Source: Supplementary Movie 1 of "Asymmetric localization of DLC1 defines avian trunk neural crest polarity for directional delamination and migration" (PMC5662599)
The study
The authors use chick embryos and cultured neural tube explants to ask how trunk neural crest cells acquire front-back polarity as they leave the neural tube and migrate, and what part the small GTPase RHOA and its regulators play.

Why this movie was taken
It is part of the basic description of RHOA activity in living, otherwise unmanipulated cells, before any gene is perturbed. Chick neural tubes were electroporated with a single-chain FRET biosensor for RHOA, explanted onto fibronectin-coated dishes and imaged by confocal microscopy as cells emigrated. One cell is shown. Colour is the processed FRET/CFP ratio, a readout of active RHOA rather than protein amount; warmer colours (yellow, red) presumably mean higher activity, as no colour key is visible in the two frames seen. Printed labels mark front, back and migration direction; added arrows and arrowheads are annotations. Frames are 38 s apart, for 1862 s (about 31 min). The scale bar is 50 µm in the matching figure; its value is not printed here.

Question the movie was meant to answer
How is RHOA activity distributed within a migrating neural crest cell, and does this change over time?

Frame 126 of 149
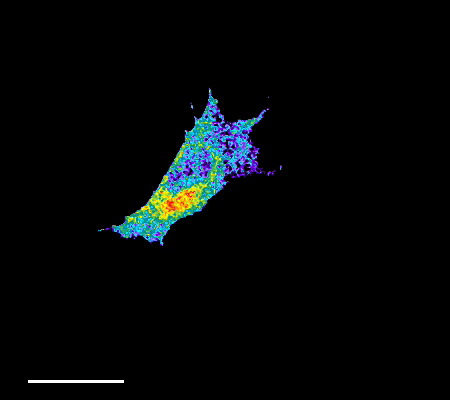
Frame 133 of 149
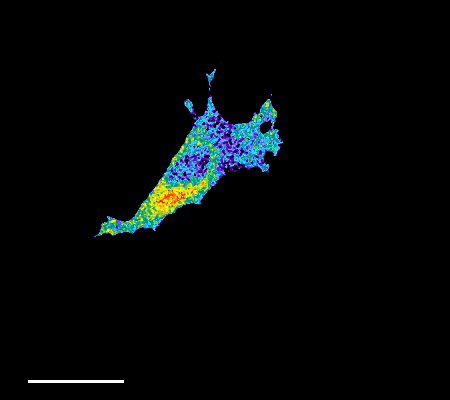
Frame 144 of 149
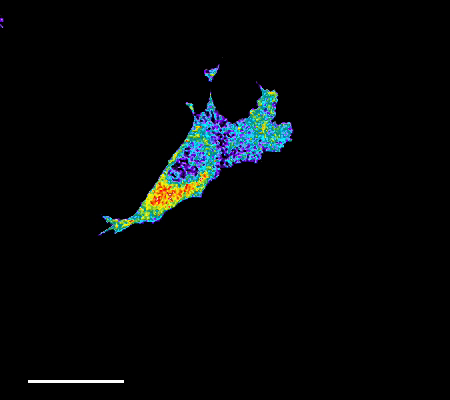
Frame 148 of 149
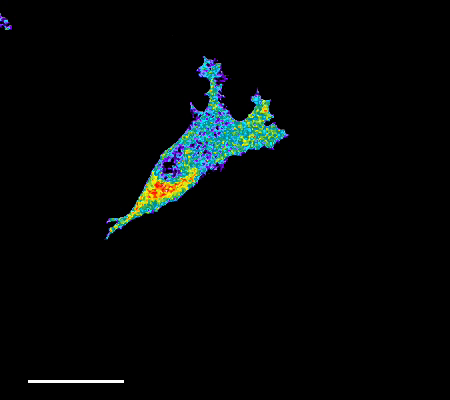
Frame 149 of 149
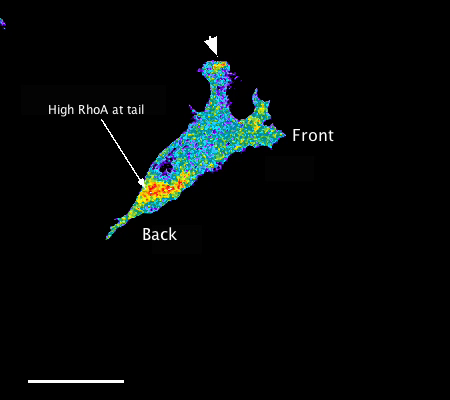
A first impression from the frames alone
A slow RHOA rise fills one of two competing fronts and makes the front-back profile non-monotonic before that front shrinks. Seen: from about frame 132 the distal outer lamella moves from low to intermediate ratio over several minutes. By frame 144 the order from rear to front is high behind the nucleus, low over the nucleus and neck, then higher again in the distal lamella. This lobe then loses area (frames 144-149), while the lower-ratio forward process thickens and widens. Known: RHOA-ROCK contractility opposes Rac-driven protrusion. Inference: besides brief foci, the front may have a slower, lobe-wide RHOA mode that helps decide which of two fronts loses. The rise appears to start while the lobe is still spreading, so thickening during retraction is a weaker explanation for its onset. Thickness or biosensor amount could still contribute.

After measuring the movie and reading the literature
RHOA signal fills one front before it shrinks
In one crawling chick neural crest cell, the RHOA signal rose over about six minutes through a side front while that front was still growing, but this happened in only one of the four shrinking fronts measured, so it does not show how the cell chooses between fronts.

A migrating cell can extend more than one front, and RHOA has been linked both to building protrusions and to pulling them in. The reader proposed that a slow RHOA rise across one of two fronts helps decide that it loses. The rise is there. The decision is not supported: of four shrinking fronts in four cells, only this one showed a lobe-wide rise first.

The file shows one sequence twice, so frames 132-149 are ten time points, about 5.7 minutes. On the movie's own colour key the outer lobe rose from about 1.15 to 1.30 while the rear peak and the rest of the cell stayed flat. The rise survives removal of empty pixels and appears in a fixed patch. With six different lobe boundaries, onset was at first-pass frame 41-42 and the area maximum at 46-47, a lead of roughly three minutes. The profile was briefly high, low, higher; the trough filled as the neck caught up. The forward process also rose slightly. The lobe was not lost by the end and is the one labelled Front.

What is untested comes first among the limits. There is no intensity channel, inactive sensor or perturbation. Thin edges read low in the FRET cells seen, and the lobe's missing pixels fell as its ratio rose, so sensor amount may contribute. Against simple geometry, the lobe exceeded the rest of the front at matched distances from the edge.

Results against a deciding role: Movie 7's arm vanished with no rise, Movie 3's lobe lost over half its area at unchanged ratio, and Movie 2's old front lost a third of its area first and brightened mainly while collapsing. In Movie 1 itself, six earlier windows lost area with no preceding rise, and the sector analysis found no general lead.

The paper already reports fluctuating front RHOA, plots multi-minute front changes in 12 cells (Fig. 1h), and describes a front gaining RHOA before becoming a rear. It does not follow this lobe; Fig. 4 adds nothing on it. The nearest outside work is PMC7380942, with front oscillation, a dark zone, a high rear and inward waves; RhoA before retraction is in PMC8942371.

Conclusion: a real local rise in the displayed ratio, probably activity, preceding one lobe's turn to shrinkage. It is a neural crest case of known front RHOA behaviour. The later rise in the neck, about 2.5 minutes behind the lobe, is its most interesting feature, and thickening could still mimic it.

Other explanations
1. Thickness, sensor amount or background bias as main cause (about 30%; may also contribute). For: low speckled thin edges, falling empty-pixel fraction, late neck and process rises during compaction. Against: onset during spreading, fixed-pixel rise, matched edge distance. Methods use background subtraction, simultaneous CFP/FRET scanning and autofocus, which lowers but does not remove it.
2. RHOA selects the losing front (about 5%). For: 1 of 4 fronts. Against: 3 of 4 fronts, 0 of 6 earlier windows in the same cell, and the Movie 1 outcome is not reached.
3. RHOA accompanies protrusion or ruffling, retraction unrelated (about 25%; overlaps the best explanation). For: the rise coincides with fastest lobe growth; RHOA in protrusion is established. Not separable with one event.
4. Bleaching, rescaling or splice (<5%). Rest of cell flat, repeated pass matches. But whole-cell mean drifts about 1.21 to 1.28 over 31 min, and frame 2 differs everywhere from frame 3, so it was not used.

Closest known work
Nearest, PMC7380942 (opened): RhoA FRET shows leading-edge oscillations, a low 'dark zone', high activity in body and rear, and a wave moving further into the cell. Same: non-monotonic profile and inward spread. Differs: other cells, no competing lobes.
PMC8942371 (opened): HT1080 cells; high RhoA-GTP appears before protrusion and before retraction onset. Same: rise before retraction. Differs: small edge windows, shorter times.
PMC4766498 (opened): fibroblasts; after PDGF protrusion RhoA reappears during stalling and stays on in retraction. Differs: drug-driven edges.
PMC5662599 (source, opened): front fluctuation and front-to-back switch in the same cell type.
PMC12113259 (abstract only): RhoA GEF recruitment can give retraction or protrusion.
Left as new: only one side lobe of one trunk neural crest cell followed with ratio and area together.

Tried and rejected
Sector cross-correlation of ratio and area change: mean about -0.23 at lags -1 to +1, mixed signs, no general lead. Earlier loss windows in Movie 1: no preceding rise. Six lobe boundaries: same order. Onset in single 10 px axial bins is noisy (42-48), so only half-rise is used for the spread. Noise as an intensity proxy: inconclusive. Frame 2 front: excluded, whole cell differs. Movie 3 left-lobe window after frame 50: contaminated by the cell body and a new protrusion. Perturbed-cell FRET Movies 8-12 and actin Movies 4-6: not opened.

